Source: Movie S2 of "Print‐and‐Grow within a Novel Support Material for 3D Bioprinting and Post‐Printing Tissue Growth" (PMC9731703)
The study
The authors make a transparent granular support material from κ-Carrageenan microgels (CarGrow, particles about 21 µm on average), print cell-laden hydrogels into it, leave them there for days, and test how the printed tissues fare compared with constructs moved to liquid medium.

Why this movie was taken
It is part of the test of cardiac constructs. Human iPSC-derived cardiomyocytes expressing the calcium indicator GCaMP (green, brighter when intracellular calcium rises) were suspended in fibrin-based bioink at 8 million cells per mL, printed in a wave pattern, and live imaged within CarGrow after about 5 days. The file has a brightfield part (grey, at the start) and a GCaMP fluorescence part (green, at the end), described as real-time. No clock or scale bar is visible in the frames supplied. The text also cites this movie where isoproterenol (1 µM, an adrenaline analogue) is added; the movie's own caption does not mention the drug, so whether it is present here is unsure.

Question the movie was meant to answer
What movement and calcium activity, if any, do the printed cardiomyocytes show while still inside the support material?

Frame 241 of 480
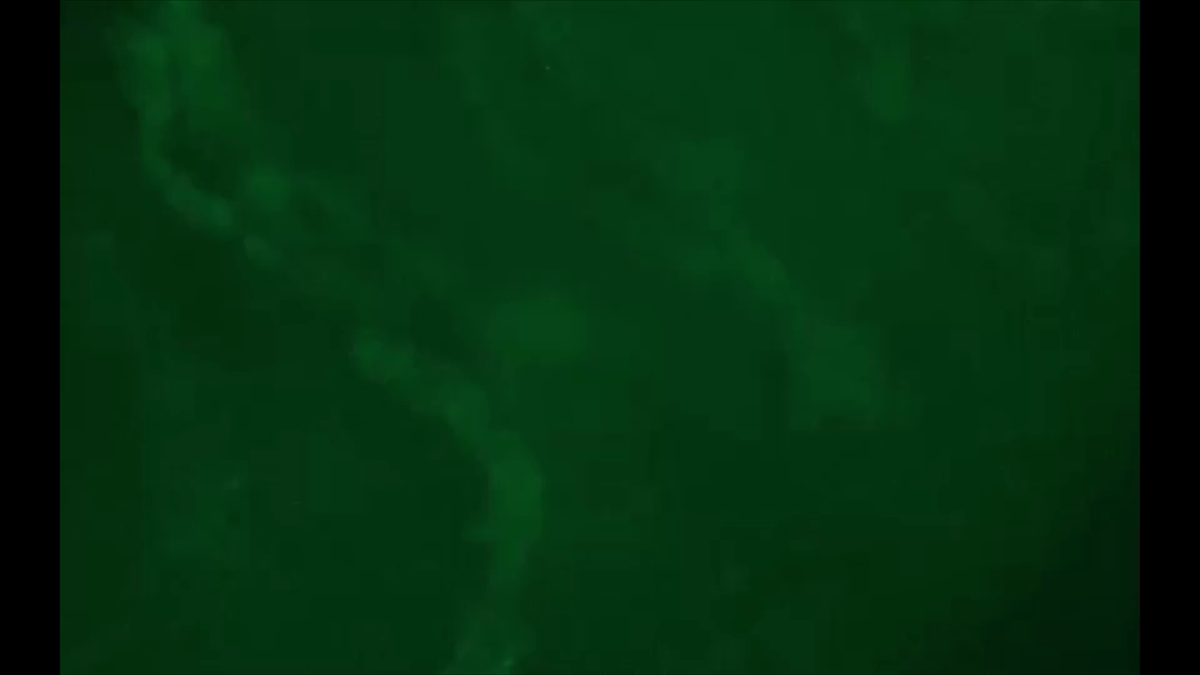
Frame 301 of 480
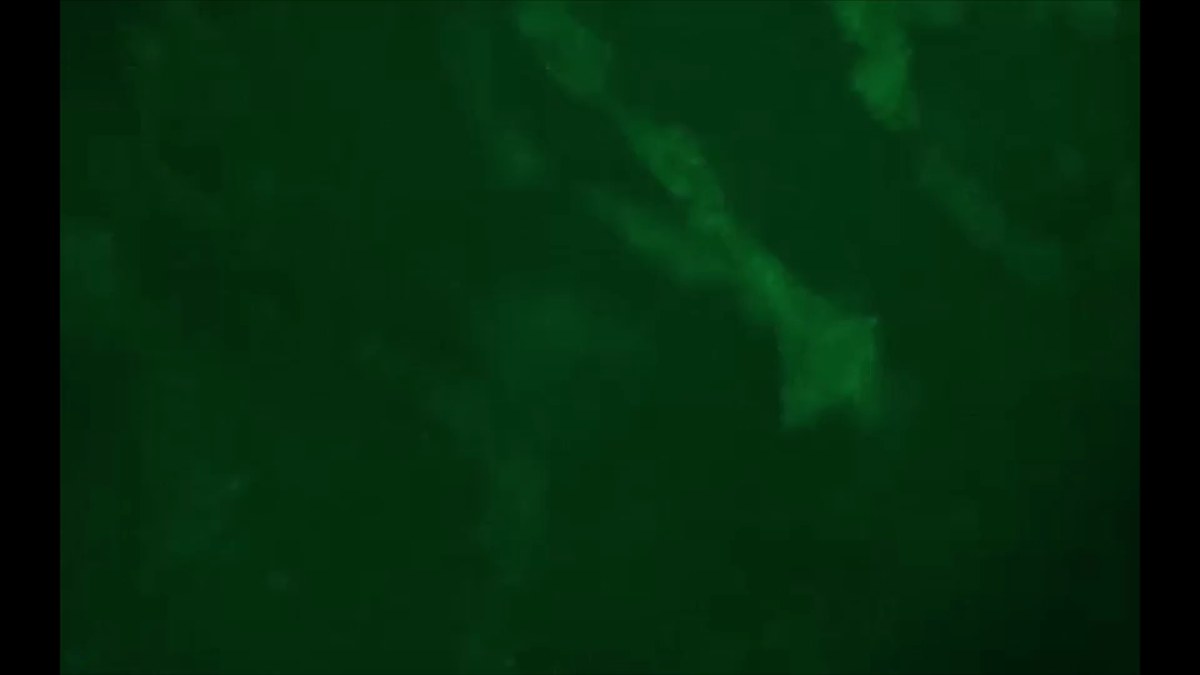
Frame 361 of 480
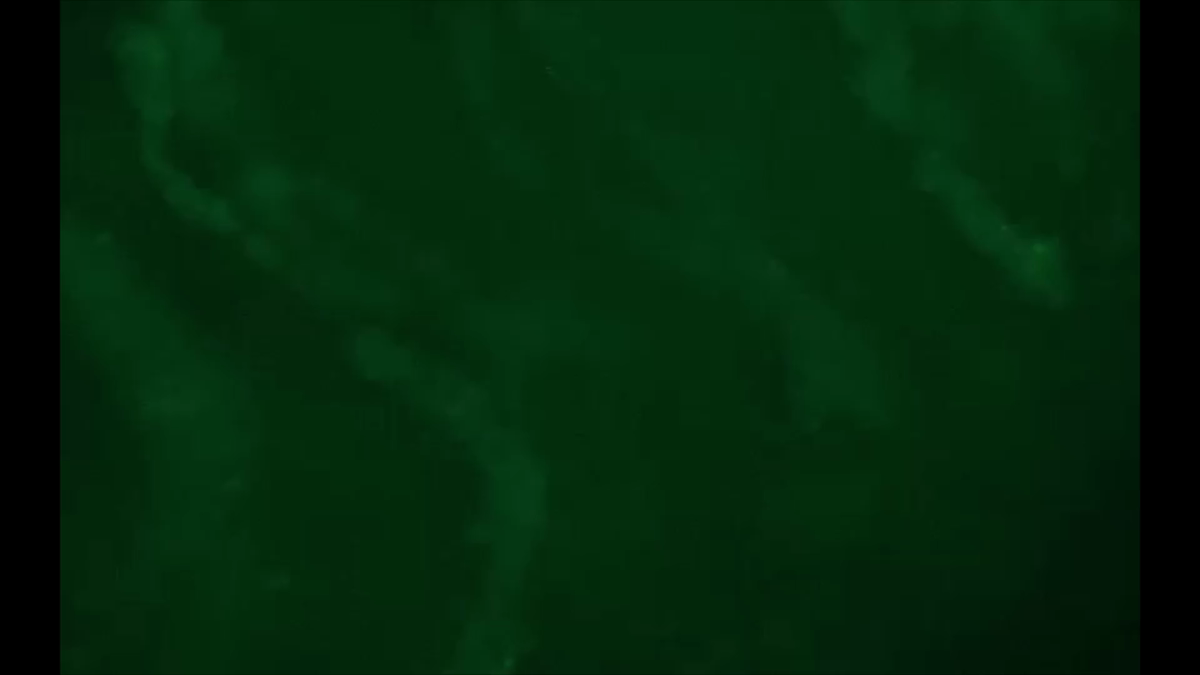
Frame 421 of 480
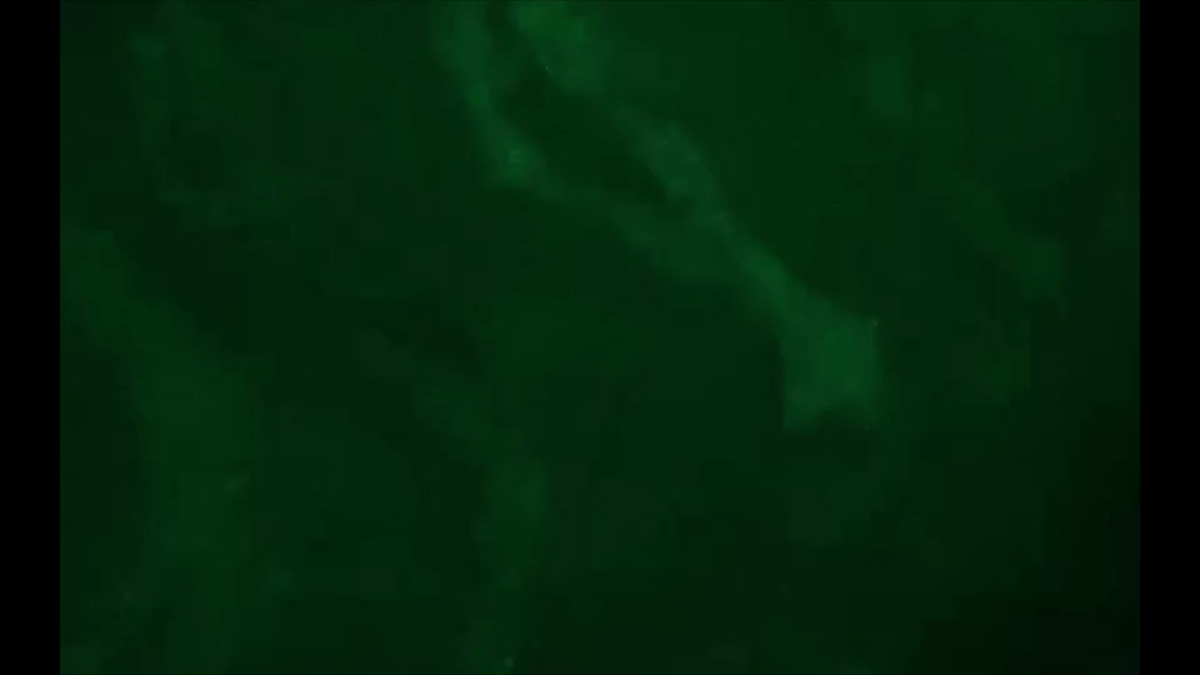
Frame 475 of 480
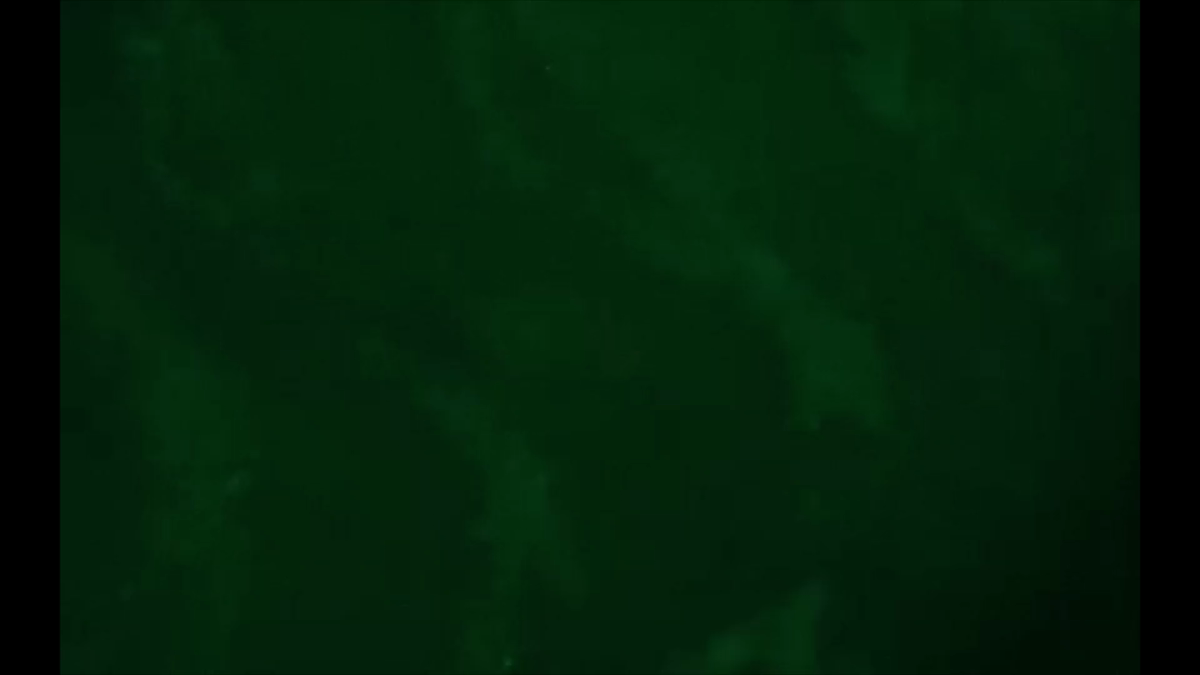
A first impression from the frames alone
The thick strand's wave may start in deeper tissue and climb into the focal plane. Early in the thick strand's firing (sheets 298, 339 and 420) GCaMP is diffuse. It includes the outer shoulder and corner beyond the crisp edge of the blunt end, and the side branch, which is out of focus in brightfield. In later-phase images (301, 380, 421 and 461) the outer shoulder is dark, the blunt end has a crisp edge and the in-focus upper segment is bright. At 420 a faint blurred patch beyond the blunt end, where brightfield shows out-of-focus clumps, also seems to glow. The notes read this as conduction along the strand from a pacemaker in the blunt end. The frames fit equally well a source in a deeper layer or outside the visible end, with the blunt end as the entry point.

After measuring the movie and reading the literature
Each beat starts in blurred tissue beside strand
In one printed strand of beating human heart cells, six of six recorded beats lit up in a blurred patch at the corner of the strand's blunt end before the sharply focused part, so the beat enters the focused tissue from an out-of-focus corner; whether that corner is deeper, and whether the beat was born there, was not tested.

What cannot be shown comes first. This is one strand, one camera view and six beats. Depth, the pacemaker site and a hidden layer would need volume imaging or a cut at the shoulder. The one depth-related test that could be run went against the first reader's wording: with the blunt end equally bright, its early edges are no blurrier than its late ones (2 matched pairs).

What is seen is firm. The green part has 40 distinct images, each repeated six times. In 6 of 6 beats the outer shoulder of the blunt end reaches half-maximum before the in-focus blunt end and before the upper strand, and added noise does not remove the order, though one beat is narrow. At frames 295 and 373 the shoulder peaks while the blunt end is at 4% and 16% of its maximum; one image later the shoulder is dim and the blunt end brightest. Scatter cannot do this. In registered brightfield the shoulder is out of focus: edges 27-30 pixels wide against 9 in the upper strand and 15-17 at the blunt edges.

Is this a second layer? The evidence is mixed. The pattern inside the blunt end differs between early and late images, and a robust two-part split puts shoulder and neck early, blunt end and upper strand late. The neck, 170 pixels from the shoulder, beats the left blunt end, 81 pixels away, in two beats clearly and one marginally, and ties in three. One thick tissue with a wave along its right margin explains nearly as much.

Brightfield, a separate recording with a different period, shows the corner moving ahead of the left blunt end in 3 of 4 beats. The upper strand moves in the same first image, so this supports corner before blunt end and nothing more.

Two parts of the account fail. The side branch is silent in the earliest glow at 295 and 373, and the patch beyond the end at 420 has its own period of 8.3 images. A tail below the shoulder leads cleanly in one beat, so an outside source stays open.

The paper reports rates and single traces only (Figure 5, Figure S8, Methods). The other movie has no cardiac cells. Waves in printed cardiac strips (PMC10693443) and depth mixing in optical maps (PMC4400155) are known. What is left is one instance and a caution: the apparent starting point in a printed strand may be only where the wave comes into view.

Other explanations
1. Pacemaker in the in-focus blunt end. Against: shoulder first in 6 of 6, blunt end 4% and 16% at the shoulder peak in the two best-timed beats. About 0.05.
2. One continuous tissue, tilted or thick, wave starting at its blurred corner and passing along the right margin to the neck. For: right bump is early; no blur change inside the blunt end at matched brightness; neck ties with the blunt centre in 4 of 6. Against: different pattern inside the blunt end early versus late, neck before nearer blunt-left in 2-3 of 6. About 0.4, nearly as good as layers.
3. Scattered light. Against: shoulder bright when the strand is dark, dim when it is brightest. Under 0.03.
4. Contraction shifting tissue through focus. For: brightfield displacement up to about 5 px, and this could alter edges. Against: shoulder brightens before the strand does, and is 30 px or more wide. About 0.05 as main cause.
5. Repeated frames, bleaching, compression. All present (6-fold repeats, baseline falls about 30%, blocking), but they do not give one order in six beats while other strands keep other periods.
6. Chance timing with neighbours. True for the 420 patch and lower clump; false for the shoulder, which has the strand's period.

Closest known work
Nearest, opened: PMC10693443, embedded-printed human iPSC cardiac strips with spontaneous calcium waves, isochrone maps and about 16 cm/s conduction. Same: a spontaneous wave along a printed cardiac filament. Differs: 2D whole-strip map; the passages read do not treat depth or an out-of-focus entry.
Opened: PMC4400155, rabbit ventricle, surface fluorescence mixes signals from depth, and earlier work there inferred subsurface wavefront direction. Same idea, different tissue, dye and method.
Opened: PMC7070090, circulating waves in human iPSC tissue rings; not layered entry.
Not opened, abstracts only: PMC6798176, PMC4164003, PMC9901774.
Left as new: only the instance, one printed strand whose first visible activity is a blurred corner in 6 of 6 beats. Nine searches returned no such report; the search is limited.

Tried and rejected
Against my reading: (1) early blunt-end edges were not blurrier than late ones in 2 matched pairs, and corner and bottom edges were narrower early. (2) The three-stage factorisation in a check held for one initialisation; random starts gave a robust two-stage split only. (3) Neck before blunt-left in 2 clear and 1 marginal of 6 beats, ties in 3; neck versus blunt centre ties in 4. (4) Side branch edge was no blurrier than the blunt end. (5) Shoulder and neck are tied in beat 259. (6) Tail leads in 2 of 6, one contaminated. (7) The upper strand moves in the same first brightfield image as the corner.
Other: first ROIs missed the blunt end and were replaced. Large-window phase correlation read 0.26 px or less, so patch fits were used and recovered a synthetic shift within about 12%. Unsigned brightfield change suggested the upper strand led; signed motion shows it first moving down-right, towards the neck, so a reversed wave is not established, but it is not excluded either. Images 12 to 14, listed as quiet in a check, are a beat onset. Conduction speed not computed: no scale bar or frame rate.

